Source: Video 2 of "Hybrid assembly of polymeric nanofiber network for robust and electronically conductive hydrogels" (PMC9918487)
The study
The authors make hydrogels from aramid nanofibers and polyvinyl alcohol (ANF-PVA) and polymerise the conducting polymer polypyrrole inside them to give a conductive nanofiber hydrogel (CNH). They measure its electrical and mechanical properties, use it as skin electrodes, and culture heart muscle cells on it.

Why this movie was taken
It is part of the cell culture tests. Cardiomyocytes from the ventricles of 2-day-old Sprague-Dawley rats were labelled with the red fluorescent dye CellTracker CM-DiI, which shows the cells themselves and is not a calcium or voltage reporter. They were cultured on three substrates: a rigid, non-conductive tissue culture plate (TCP), ANF-PVA without polypyrrole, and CNH. The caption lists them in that order; they are probably shown one after another, but which frames belong to which substrate is not certain unless labelled. The first frame has a 100 µm scale bar. Frame interval, playback speed and culture age for this movie are not stated.

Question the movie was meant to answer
Do the labelled cardiomyocytes or their surroundings move on each substrate, and if so, how does the movement compare between substrates?

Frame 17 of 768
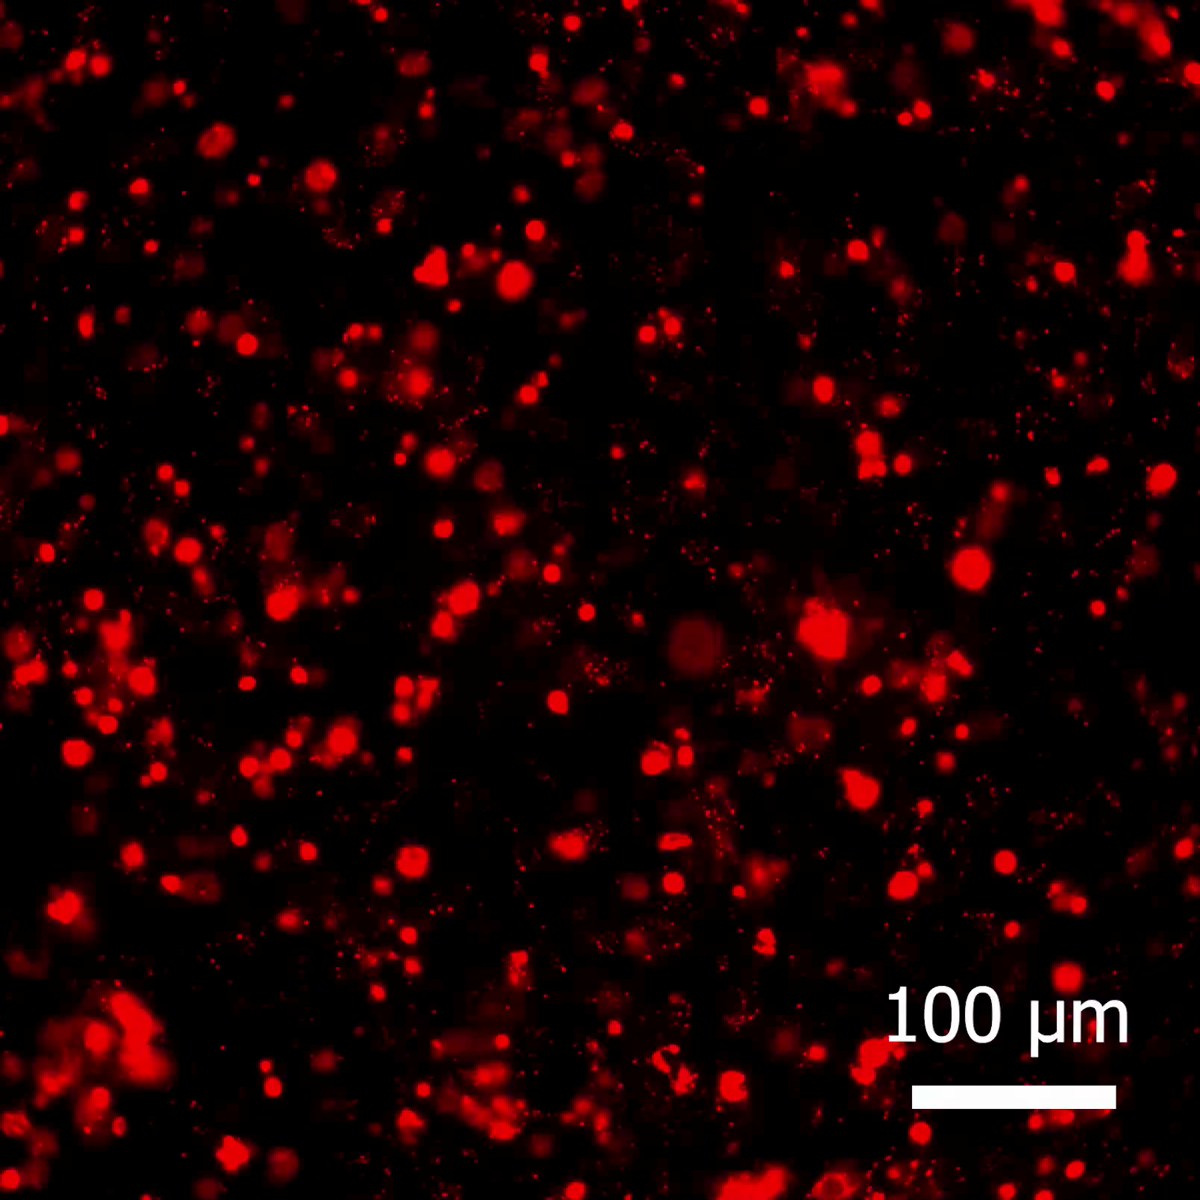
The system is a culture of neonatal rat ventricular cardiomyocytes, cells that in other cultures often beat on their own. An action potential lets calcium in through L-type channels, ryanodine receptors release more from the sarcoplasmic reticulum, and the sarcomeres shorten. Integrin adhesions pass that force to the substrate, while gap junctions carry the depolarisation to neighbours, so touching cells can beat together. A rigid plate barely yields to this pull, whereas a soft hydrogel can deform with it, and a conductive one might also help couple separated cells electrically. The movie tests whether movement differs between such substrates; its opening title card says that these first cells are on the tissue culture plate.

CM-DiI lodges in membranes, so its brightness reports dye load and focus, not calcium or voltage. Here most of the bright bodies are compact and rounded, roughly 6–25 µm across, single or in small clumps, and blurred ones lie at other heights. They are probably poorly spread, loosely attached or dying cells, with the smallest perhaps fragments. Patches of fine puncta between them may be flatter, spread cells holding dye in endocytic vesicles, though debris is possible. No continuous, aligned muscle sheet shows in this label, and one still frame cannot reveal beating.

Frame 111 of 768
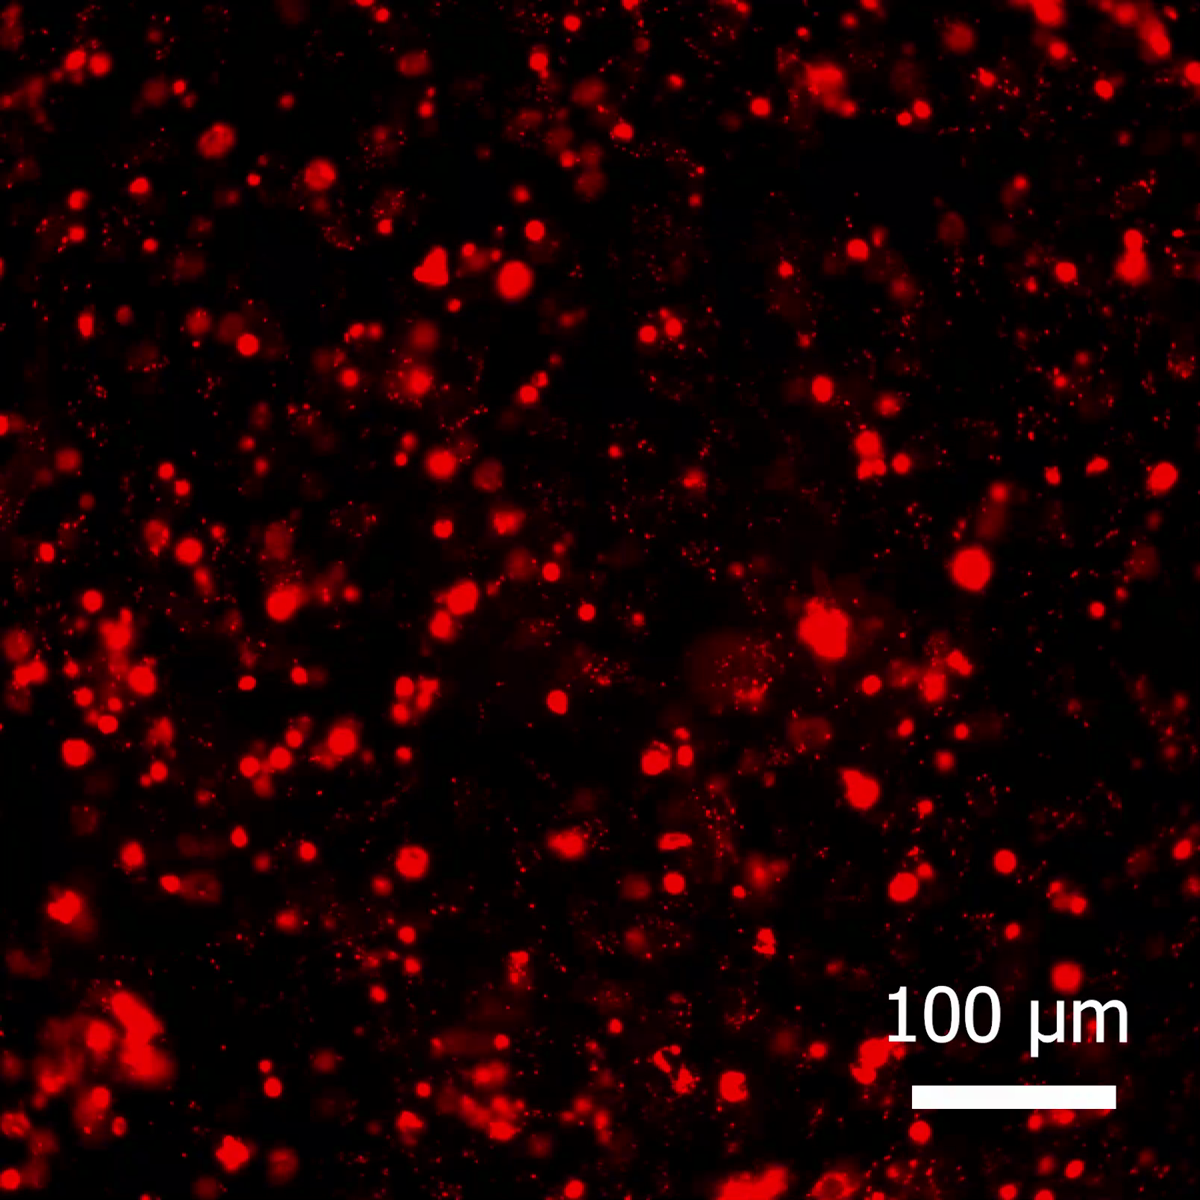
The cardiomyocytes on the plate are beating, weakly and locally. Small patches across the field, among both puncta and rounded bodies, jump and return about every 11 frames. Most rhythmic patches move only about 0.4 µm, a few 1–2 µm, and their directions differ from place to place while the timing is shared to within about a tenth of a beat. Stage shake would move everything the same way, and the field as a whole stays put. Flat, spread cells are therefore probably contracting under and between the rounded ones and tugging them, which also means many rounded bodies are attached to something. Shared timing suggests gap-junction coupling through a layer this label barely shows, while the stiff plate keeps the strokes short.

One blurred, rounded body beside the large bright clump behaves differently. It drifts about 24 µm toward the puncta below that clump and rocks sideways by several micrometres all the way, about twice per beat of its neighbours. Its disc widens from about 27 to 40 µm and dims, but its total light does not fall, so it is leaving the focal plane rather than lysing. It is probably a loose cell carried by the medium, perhaps stirred by the beating below; its rocking is not its own contraction that we can show.

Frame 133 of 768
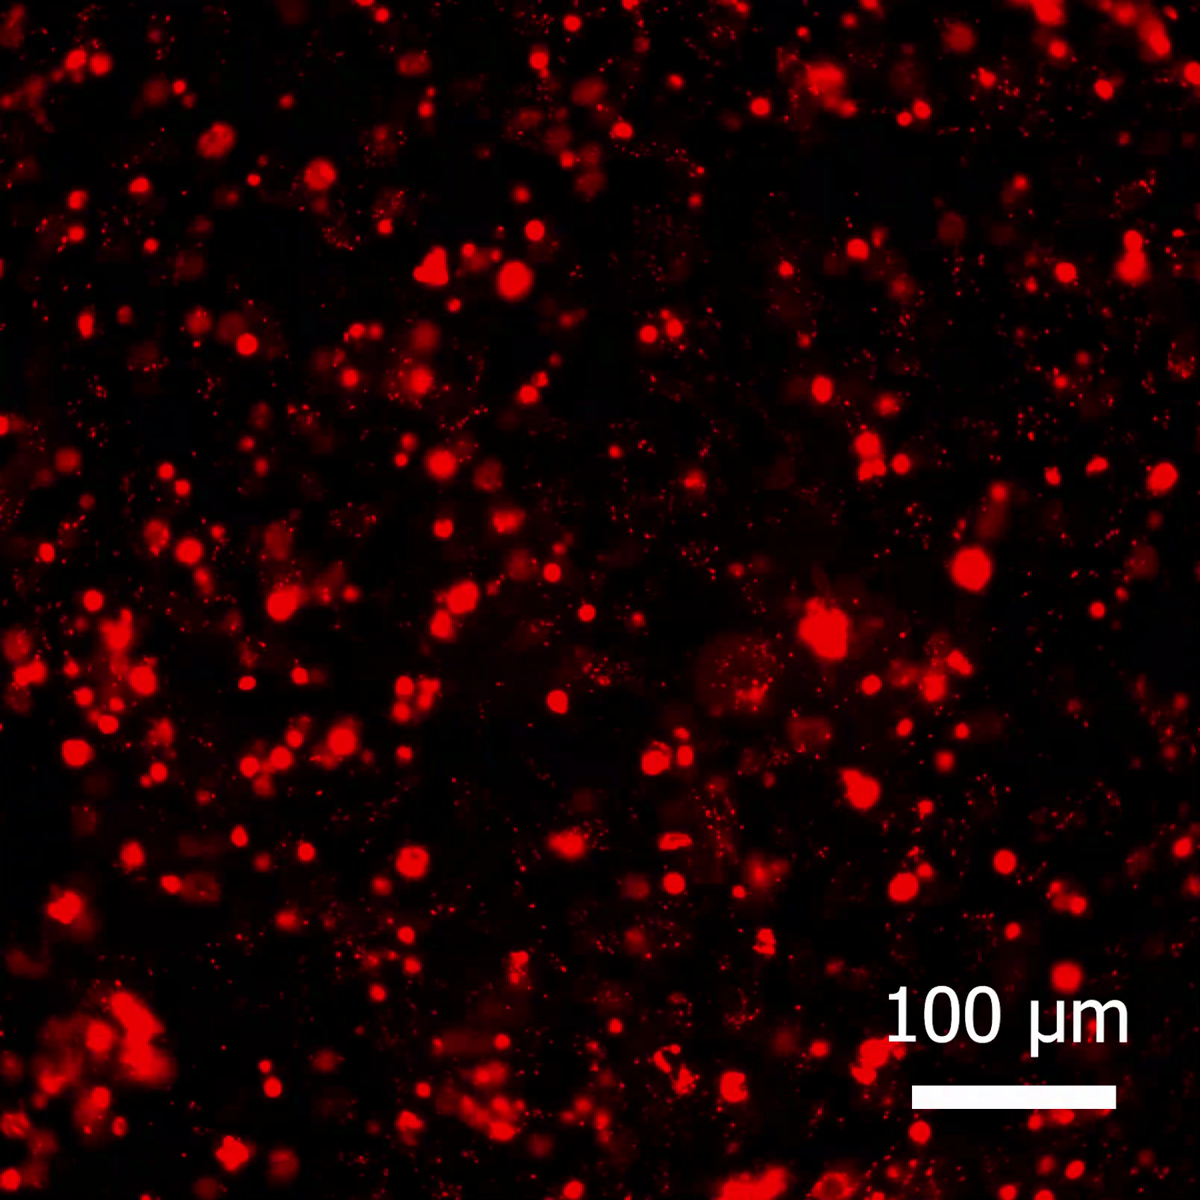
The cells on the plate keep making the same small local twitches through about two more beats, with no net displacement of the layer. Each patch returns to its place after a stroke of around a micrometre or less, so the contractions are elastic and too weak, or too firmly resisted by the plate, to drag the whole culture. A still comparison of two frames therefore hides them.

The blurred body beside the large clump has nearly stopped travelling, moving only about 4 µm further, and hovers over the patch of puncta. It still swings from side to side by several micrometres, roughly twice in each twitch of its neighbours, as it did during its drift. Its disc stays about three times as wide as a typical cell, so it is probably a weakly tethered or floating cell above the focal plane. The near match of its rocking to twice the beat suggests that medium pushed and pulled by the beating layer moves it, or that an unlabelled cell tugs its tether on contraction and again on relaxation. Either way it reports mechanical activity around it rather than shortening of its own.

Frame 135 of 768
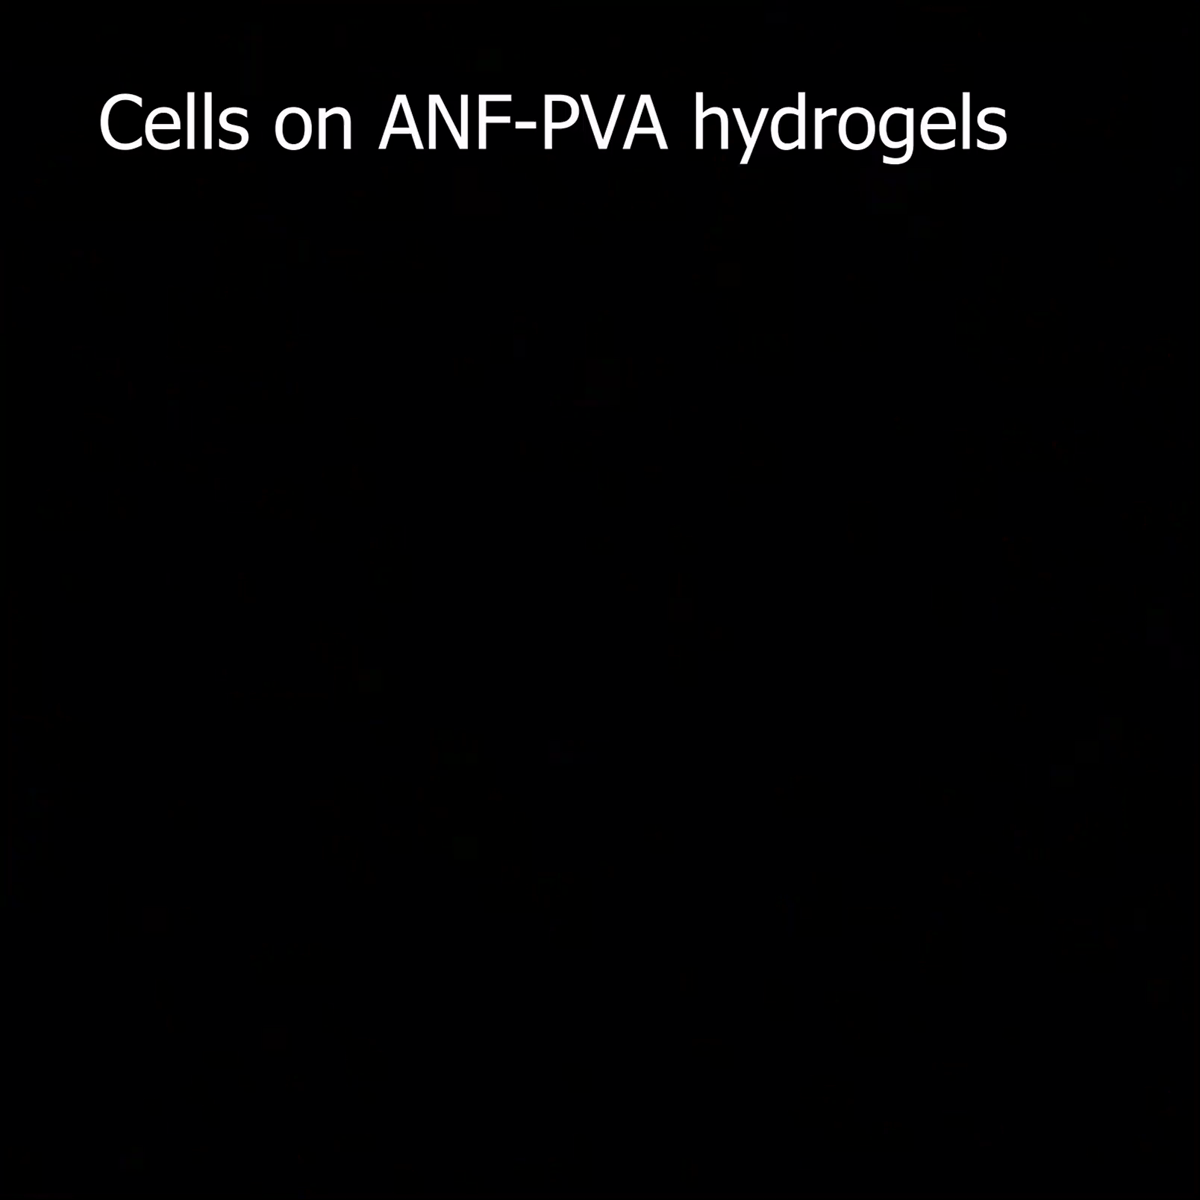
No cells are on view here. The movie has cut to a title card naming ANF-PVA hydrogels, so the darkness is not cell death or loss of CM-DiI. The card introduces the next culture and closes the plate sequence, whose cells twitched in small local strokes.

The new substrate changes what the cells pull against. ANF-PVA is a hydrated nanofibre network without polypyrrole, probably much softer than the plate, so a twitching cell could shorten further and drag the gel and its neighbours along. In other work, neonatal rat ventricular tissues did most contractile work on gels of about 13 kPa, near healthy heart muscle (PMC5874032). Any spread of excitation here should still rely mainly on cell contacts, without help from a conducting polymer. More movement than on the plate would therefore suggest an effect of compliance, fibre texture or adhesion rather than conductivity.

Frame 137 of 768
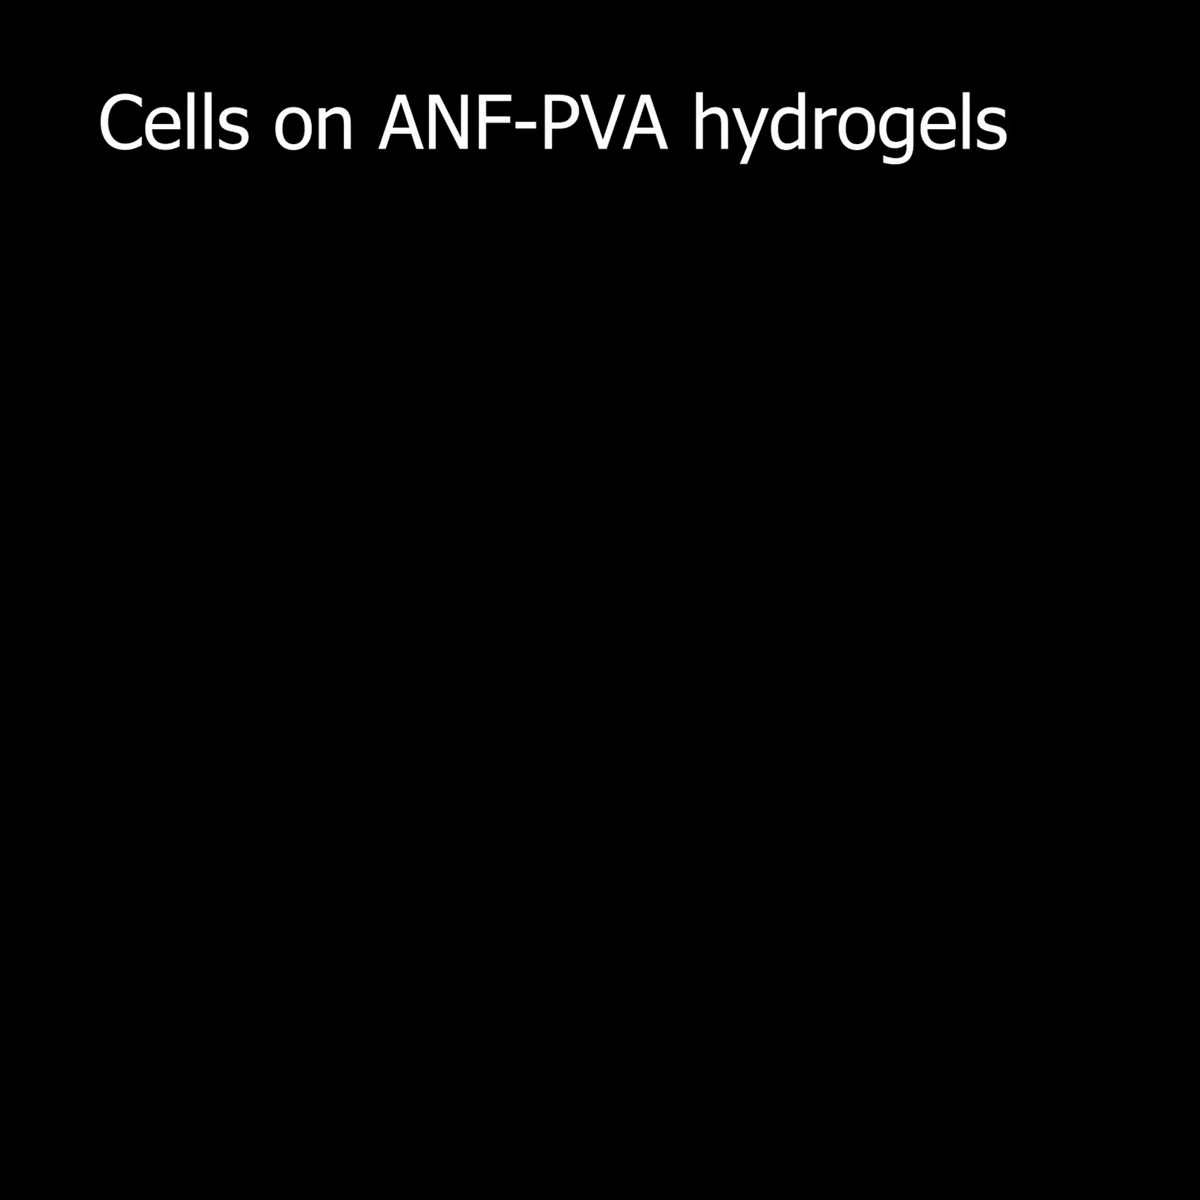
No cardiomyocytes are on view over this interval, so the movie tells us nothing new about how they behave. The ANF-PVA title card is still up, and the faint traces behind it in the previous frame, visible only after strong brightening, were compression remnants of the earlier scene rather than dim CM-DiI in living cells. Their disappearance is therefore not dye loss, detachment or death.

The comparison itself is still open. When cells on the gel appear, the useful sign of contraction will be neighbouring bodies and puncta that move toward a common point and return at regular intervals, since a compliant network should carry a twitch further than the plate did. A single body wandering or rocking alone, like the blurred one on the plate, would more likely reflect loose attachment.

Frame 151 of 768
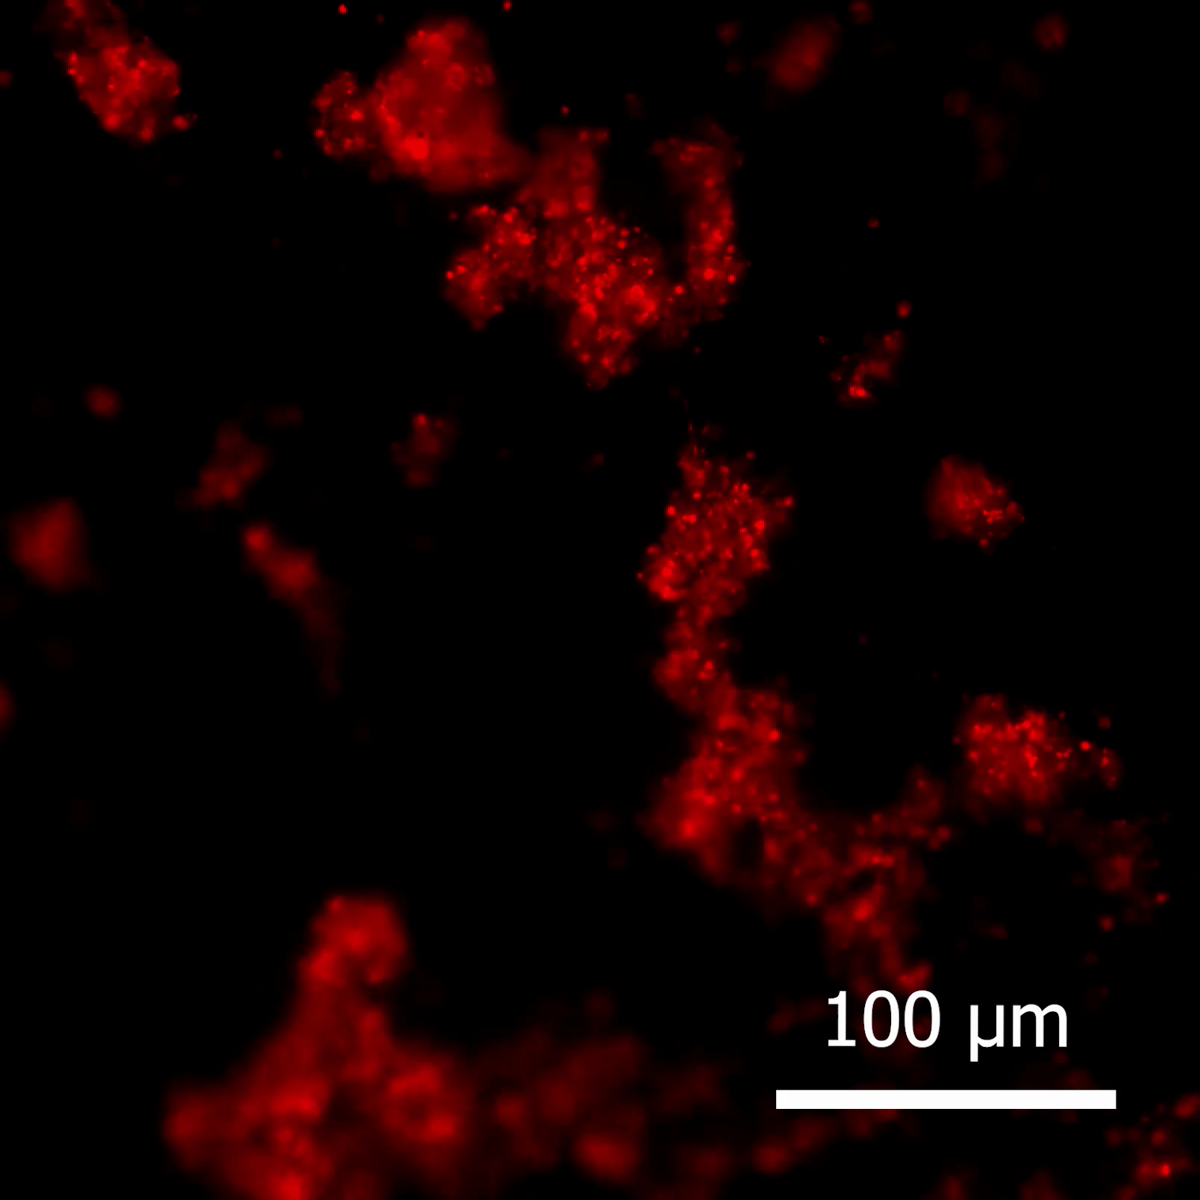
The cardiomyocytes presented as the ANF-PVA culture are gathered into connected aggregates, rather than the mostly separate rounded bodies on the plate. One branching strand, with small gaps inside it, runs roughly 170 µm, and another irregular cluster spans about 125 µm; smaller clumps sit apart. In other work, cells bind only weakly to plain PVA nanofibres and clump over time (PMC11433135), so N-cadherin contacts between cells may be outcompeting integrin adhesion to the gel. Denser seeding or local clumping could give the same pattern.

CM-DiI appears as puncta over a diffuse glow, probably dye in endocytic vesicles and membranes, so individual cell borders and sarcomeres cannot be read. Sharp and blurred clusters in one field place cells at different heights, through piling up or an uneven gel.

If gap junctions have formed, each strand could conduct and shorten as a unit, while the dark gaps would probably isolate clusters electrically, unless unlabelled cells bridge them. This first view of the culture cannot show whether any are beating.

